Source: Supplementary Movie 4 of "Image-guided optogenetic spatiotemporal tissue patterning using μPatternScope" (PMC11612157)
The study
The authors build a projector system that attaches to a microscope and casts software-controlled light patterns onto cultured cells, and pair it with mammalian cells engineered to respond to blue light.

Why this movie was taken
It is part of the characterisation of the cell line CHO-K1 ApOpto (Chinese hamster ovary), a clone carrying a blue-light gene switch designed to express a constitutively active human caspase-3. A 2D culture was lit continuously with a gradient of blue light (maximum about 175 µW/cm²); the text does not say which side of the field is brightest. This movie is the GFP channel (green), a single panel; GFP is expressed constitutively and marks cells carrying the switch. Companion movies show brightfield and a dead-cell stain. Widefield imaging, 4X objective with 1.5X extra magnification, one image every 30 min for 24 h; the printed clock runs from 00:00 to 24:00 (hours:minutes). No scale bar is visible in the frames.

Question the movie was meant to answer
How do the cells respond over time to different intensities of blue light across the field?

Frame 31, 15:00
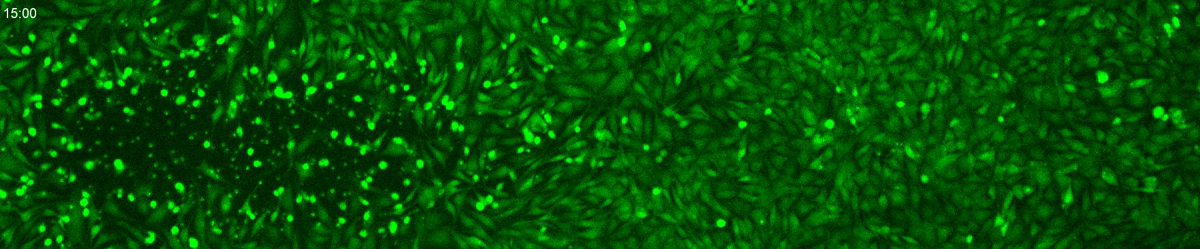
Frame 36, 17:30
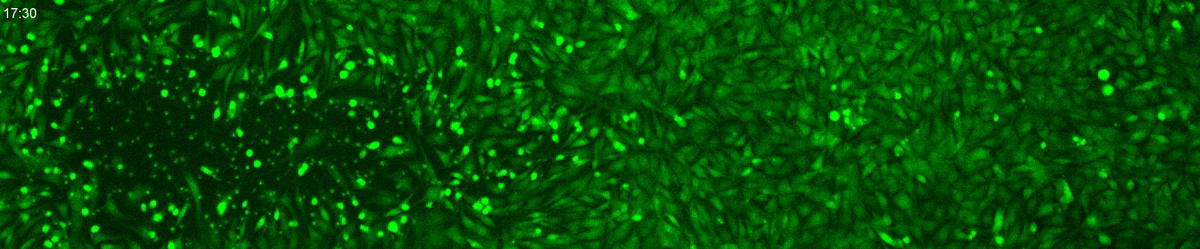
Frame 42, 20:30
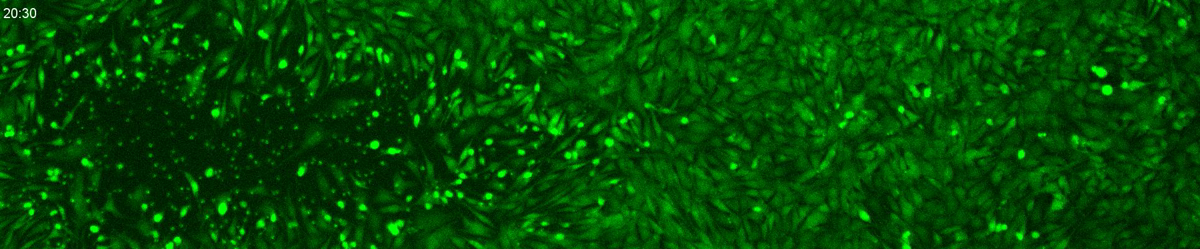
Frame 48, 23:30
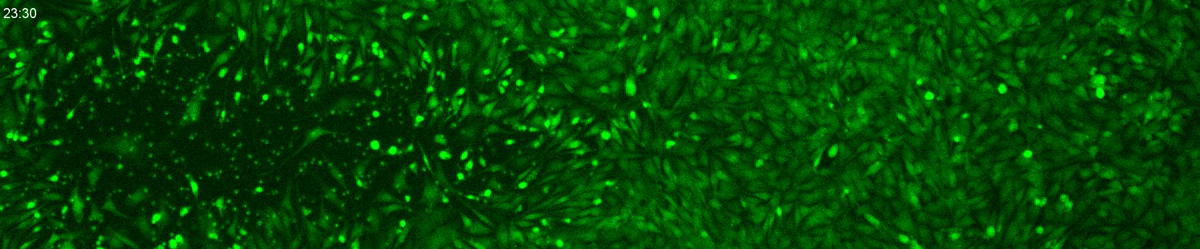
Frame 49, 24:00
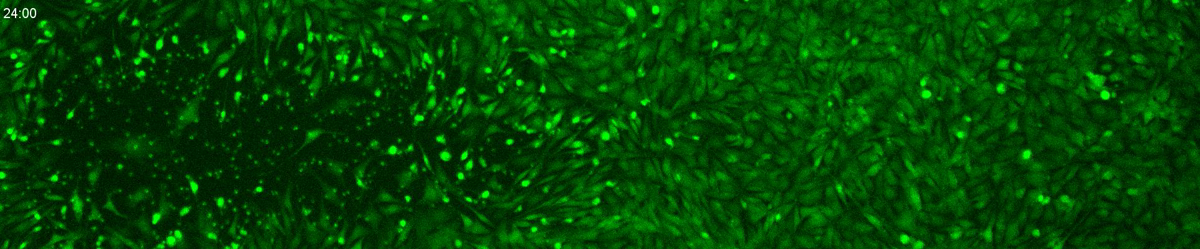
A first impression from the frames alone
A bright body thought to rupture moves steadily before and after it dims, ending as a crawling, speck-covered cell. Seen: the largest compact body drifts into the clearing from about 17:30 to 19:30, when most corpses hold still. By 20:30 it is gone and a broad, dim cell studded with GFP specks lies slightly farther along the same path. That cell keeps creeping the same way until 24:00, leaving some specks behind. Note 9 read the 'faint halo with specks' as late leakage, but the continuous path means the halo is, or covers, a motile cell. Inference: a survivor carried a corpse that broke up on it, or took up its fragments; less likely, a rounded cell re-spread, which would be recovery from a death-like state. A chance overlap with a separate survivor is also possible because frame 41 is not shown here.

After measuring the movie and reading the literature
Crawling survivor moves beside a dead cell, leaves it
In one tracked event, the bright body did not turn into the crawling cell: a dead-cell stain shows it was already dead, it moved while in contact with a separate living cell, and it stopped when its green protein was lost while a living cell, most likely the same one, crawled on past older corpses.

Two tests the finding needs cannot be run here: frames faster than 30 min to follow the living cell across 20:00-20:30, and optics or labels to tell pushing from tethering or uptake. What follows rests on one event.

The first reader saw a large bright body drift into the clearing, vanish, and be replaced on the same path by a broad dim cell covered in specks. The drift, the dimming and the crawling cell are real. The single object joining them is not.

The body travels about 19 px between 17:30 and 19:30, while drift is at most 0.1 px per frame and 93 dead nuclei in the zone move a median of 0.6 px over frames 36-41. It is already strongly SYTOX-positive by 15:30, at least 4.5 hours before it dims. A separate flat, SYTOX-dark cell lies against it during the drift. Between 20:00 and 20:30 the body loses GFP but keeps its SYTOX signal. The stained remnant settles near (201,75) while a flat cell continues to about (189,111). That rules against re-spreading of a dying cell. Several specks were remnants of older corpses already there, and of five trackable stained spots near the cell at 20:30, none moved more than 5 px with it; two were lost. So the cell mostly crawls past the specks.

The survivor at 20:30 is probably the one seen at 20:00, but this needs a 20 px step and little GFP lies ahead of the body at 20:00. I put it at 0.8; the two-object conclusion does not depend on it.

Do survivors move corpses more generally? In this field, halo-free corpses with more living-cell contact moved over 5 px more often (5 of 10 against 1 of 39), and two more flat cells, picked by eye, have corpses moving with them. Against this, contact at the start predicts later movement poorly (rho 0.17), and most contacted corpses stay put in the last 3.5 h (2 of 18 moved). Association is shown; cause is not. GFP loss looks like ordinary late leakage, not more frequent with contact.

The paper does not report this. It describes cells entering lit areas from dark borders; Fig. 3d shows three times and Fig. S8 counts dead cells. Its dark upper margin is a plausible source of survivors. The nearest work opened describes zebrafish epithelial cells pushing apoptotic cells. What remains new is only the setting, so I score it low: a modest example of a known kind, and a correction of the original reading.

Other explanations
A. The rounded body re-spread: 0.02. Against: SYTOX-positive for >=4.5 h, stained remnant left behind, the dim cell coexists beforehand. 
B. Engulfment of the corpse or fragments: 0.1. The remnant is left behind, and 0 of 5 trackable nearby stained spots moved >5 px with the cell; 2 lost spots and a few visible at f46-49 could be on, under or inside it. Integrated GFP does not rise (36k at f42, 28k at f49), but there is no pre-contact baseline. 
C. Leaked GFP only: 0.02. The halo is compact and crawls; brightfield shows a flat sheet. 
D. A different survivor arrived between 20:00 and 20:30: 0.15, raised because the f41 profile shows little GFP ahead of the body. The two-object conclusion would stand. 
E. Contact triggers the corpse's GFP loss: 0.05. 65 of 666 body-intervals show abrupt loss across the zone; contact 0.49 lost against 0.52 kept, P=0.17. The first, stricter detector gave a difference in the opposite direction (lost 0.50, kept 0.60, P=0.04, 11 losses) but missed the visible losses. 
F. Drift or convection: excluded by stationary neighbours.

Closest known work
Nearest: PMC13522565 (opened, passages): its authors state that zebrafish epithelial 'arms' push apoptotic cells and drive their movement and dispersal. Same: living non-professional neighbours move dead cells. Differs: embryo epithelium with engulfment and tested mechanism. Left as new here: only the setting (flat CHO survivors in an optogenetically killed 2D sheet, stained corpses); no mechanism. Its ref. 8, the earlier report, was not found. 
PMC5712531 (opened, passages): review; fibroblasts, endothelial and epithelial cells engulf apoptotic cells. No uptake is shown here. 
PMC9942801 (opened, passages): HeLa cells can survive direct caspase-3 activation. Differs: this body was SYTOX-positive. 
PMC11390485 (abstract only): hair follicle stem cells engulf dead neighbours. 
PMC11612157 (source): migration at pattern borders.

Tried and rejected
Contact triggers GFP loss: not supported (a check's stricter detector missed the visible losses). Survivor GFP rise as a sign of uptake: none, no baseline. Sweeping of specks by the survivor after 20:30: not supported, 0 of 5 trackable spots moved >5 px. Wide 'survivors redistribute corpses' claim: narrowed, since start contact predicts poorly. Drift, repeats and channel offset checked. Tic-tac-toe movie too slow. Searches on carried cargo or debris gave nothing closer.

